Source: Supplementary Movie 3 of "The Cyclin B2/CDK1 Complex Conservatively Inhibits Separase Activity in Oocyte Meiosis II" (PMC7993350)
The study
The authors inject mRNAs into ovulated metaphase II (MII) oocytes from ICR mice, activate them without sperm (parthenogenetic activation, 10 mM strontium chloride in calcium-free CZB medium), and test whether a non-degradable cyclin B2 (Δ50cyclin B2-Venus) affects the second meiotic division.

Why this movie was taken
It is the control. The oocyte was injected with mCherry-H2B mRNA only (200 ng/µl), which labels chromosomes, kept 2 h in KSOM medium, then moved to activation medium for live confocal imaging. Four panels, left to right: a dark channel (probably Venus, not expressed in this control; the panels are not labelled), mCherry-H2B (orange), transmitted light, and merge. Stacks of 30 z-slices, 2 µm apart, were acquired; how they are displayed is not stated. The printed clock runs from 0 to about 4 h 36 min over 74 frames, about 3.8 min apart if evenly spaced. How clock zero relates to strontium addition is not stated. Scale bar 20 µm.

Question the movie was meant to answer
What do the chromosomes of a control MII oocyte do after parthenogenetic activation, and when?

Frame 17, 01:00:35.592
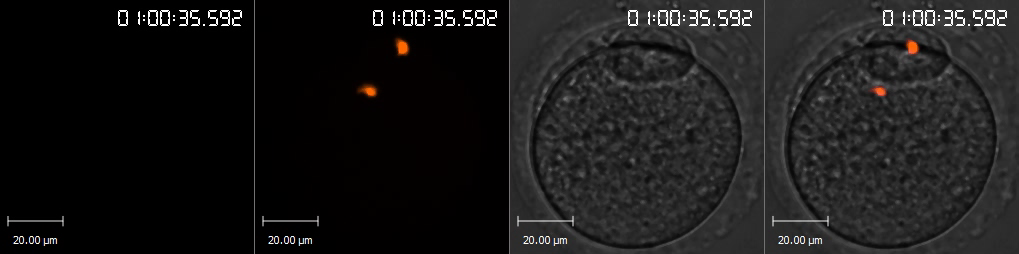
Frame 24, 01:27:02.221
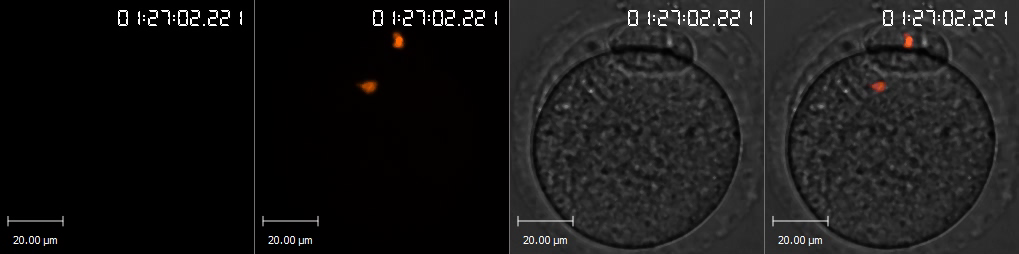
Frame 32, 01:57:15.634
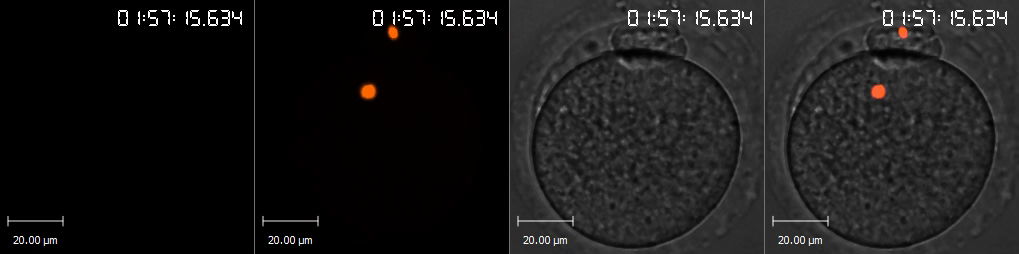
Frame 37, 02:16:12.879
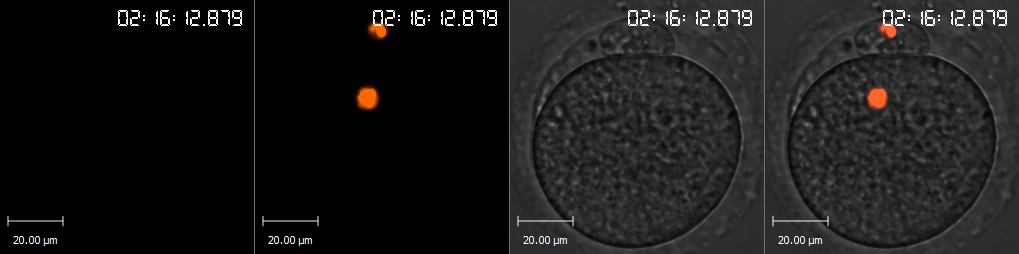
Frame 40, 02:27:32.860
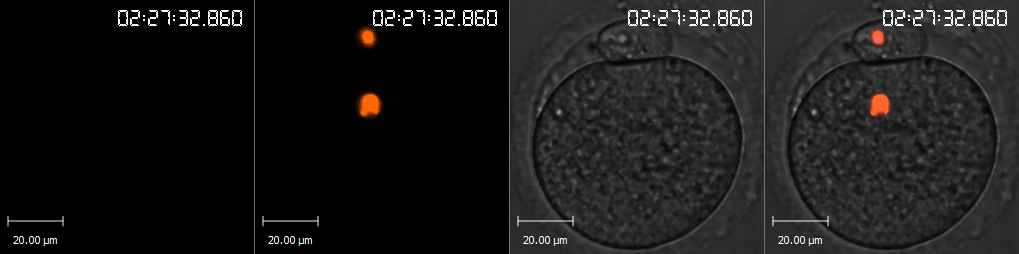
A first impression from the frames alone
Egg chromatin reverses direction from outward to inward as it rounds into a nucleus. In the frames the retained set creeps outward during telophase, by roughly 7-8 µm in projection from about 15 min to 1 h 42 min. It keeps pace with the retreating inner boundary of the polar body at first, then lags behind it. Between about 1 h 50 and 1 h 57 min, as the tail disappears and the set rounds, it turns inward. It then travels roughly 11 µm deeper by about 4 h 09 min. The first inward step, about 2 µm in two frame intervals, looks faster than the later drift, and the polar body's chromatin does not follow it. The notes describe these pieces separately and place possible active migration after 3 h 24 min, but the whole path suggests one switch. Inference: condensed chromatin is still coupled to the midzone or cortex, and forming a nuclear surface both uncouples it and lets actin or dynein-microtubule forces carry it in. Passive release from a disassembling spindle, or slow turning of the egg, could contribute.

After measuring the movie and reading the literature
Turning egg mimics outward drift before nucleus sinks
In one activated, unfertilised mouse egg, most of the chromosomes' apparent outward drift after 45 minutes is explained by the egg turning in front of the camera, whereas their inward movement as they round into a nucleus is real and resembles known pronuclear migration.

What cannot be tested comes first: there are no raw z-stacks, no envelope marker and no inhibitors, and 0 of 1 other dividing egg repeats the inward turn. Everything below is one egg.

After activation, a mouse egg splits its sister chromatids, expels one set in a polar body and wraps the other in a nucleus. The first reader saw the retained set creep outward, then turn inward as it rounded, and proposed one switch between forces. The projected reversal is in the pixels: about 8 µm outward by frame 29, then about 13 µm inward by frame 67, with the egg centre nearly fixed. The two legs have different causes.

From frame 13 to 29 the polar body's chromatin recedes from the centre by the same total factor, 1.136 against 1.137, while the polar body rolls from overlying the egg into profile. Turning does this. The fit is not exact: the retained set runs ahead until frame 20 and falls back afterwards, so about 1 µm of real outward motion remains. The polar-body rim outruns the chromatin, as a surface point nearer the viewing axis should during the same turn. Before frame 11 no correction is possible, and real outward motion there is about as likely as not: Movie 5 shows one along the polar-body axis, and cortical attraction in anaphase II is published (PMC8448345).

The inward leg is real. The polar body stays in profile while the distance ratio falls from 0.53 to 0.21. It starts at 105 min, and chromatin growth at 111 min. The quick first step is partly growth, and cytoplasm beneath flows inward about half as far early on, though little after frame 45. That flow was already inward before the turn, which speaks against it as the trigger.

Fertilised zygotes do much the same: the female pronucleus forms 23.7 µm from the centre, held off the surface by the spindle remnant, and then moves in (PMC7864974). This egg is faster, 0.15 against 0.06±0.08 µm/min. The source paper prints the frames and measures none of this.

Movie 5 ends about 33 min after rounding with no inward turn, so it neither repeats nor excludes it.

One addition. Granules become more restless near frame 29, correlation 0.79 to 0.62, with no change outside the egg; the undivided egg of Movie 4 stays at 0.92-0.94. That is one egg against one, with different cyclin and texture. Rounding, inward movement and loosening coincide; none is shown to cause another.

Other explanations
1. True outward pull by midzone or cortex. f13-29: at most about 1 µm of it (f13-20), 0.1 as main cause. Before f13: open, about 0.5; for it, f11-13 is not matched by the polar-body set, Movie 5 goes outward along the polar-body axis, and PMC8448345 reports cortical attraction in anaphase II. 
2. Rotation also makes the inward leg: against, polar body stays in profile and ratio falls 2.5-fold; <0.05. 
3. Cytoplasmic flow carries the set: texture moves inward about half as far early, a ninth late; partial contribution 0.35. Against as trigger: same inward flow before the turn. 
4. Growth shifting the centroid: part of the f30-32 step, not 13 µm; 0.05. 
5. Stage drift, focus or saturation: centre stable, contrast without a step; 0.03. 
6. Nuclear surface formation releases the set: timing fits (105 v 111 min, one to two frames) but no envelope marker, turn fitted slightly before growth, and granules change at the same time; a common cause is equally possible. Cannot tell.

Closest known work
PMC7864974 (opened), the nearest: in fertilised mouse zygotes the female pronucleus forms 23.7±2.7 µm from the centre, held off the surface by the spindle remnant, then moves inward at 0.06±0.08 µm/min in the first 30 min and more slowly later, by actin (Rab11a/Spire/Formin-2) and dynein-microtubules. Same: start radius (about 22 µm), inward start at formation, slowing. Differs: no sperm; faster here (0.15), n=1. Left as new: only the sperm-free case and the granule step. PMC4725770 (opened): actin/Myosin-Vb flows centre pronuclei in zygotes. PMC8448345 (opened): parthenogenetic anaphase II, outward attraction of chromatids and spindle rotation; passages read do not follow pronuclei. PMC3179692 (opened): strontium-activated eggs, spindle rotation, polar body extrusion. PMC4058113 (abstract only): MAPK fall needed for pronuclear formation.

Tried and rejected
Stage drift by circle fit: rejected. Midplane granule flow as a rotation test: non-uniform, depth unknown, not used. Exact rigid rotation: halves of the leg deviate in opposite directions, so claim reduced to 'most of'. Focus or contrast change behind the granule step: no step in contrast, outside-egg control flat. Unseeded Movie 5 tracking picked up noise, replaced. Search for egg rolling found no match.

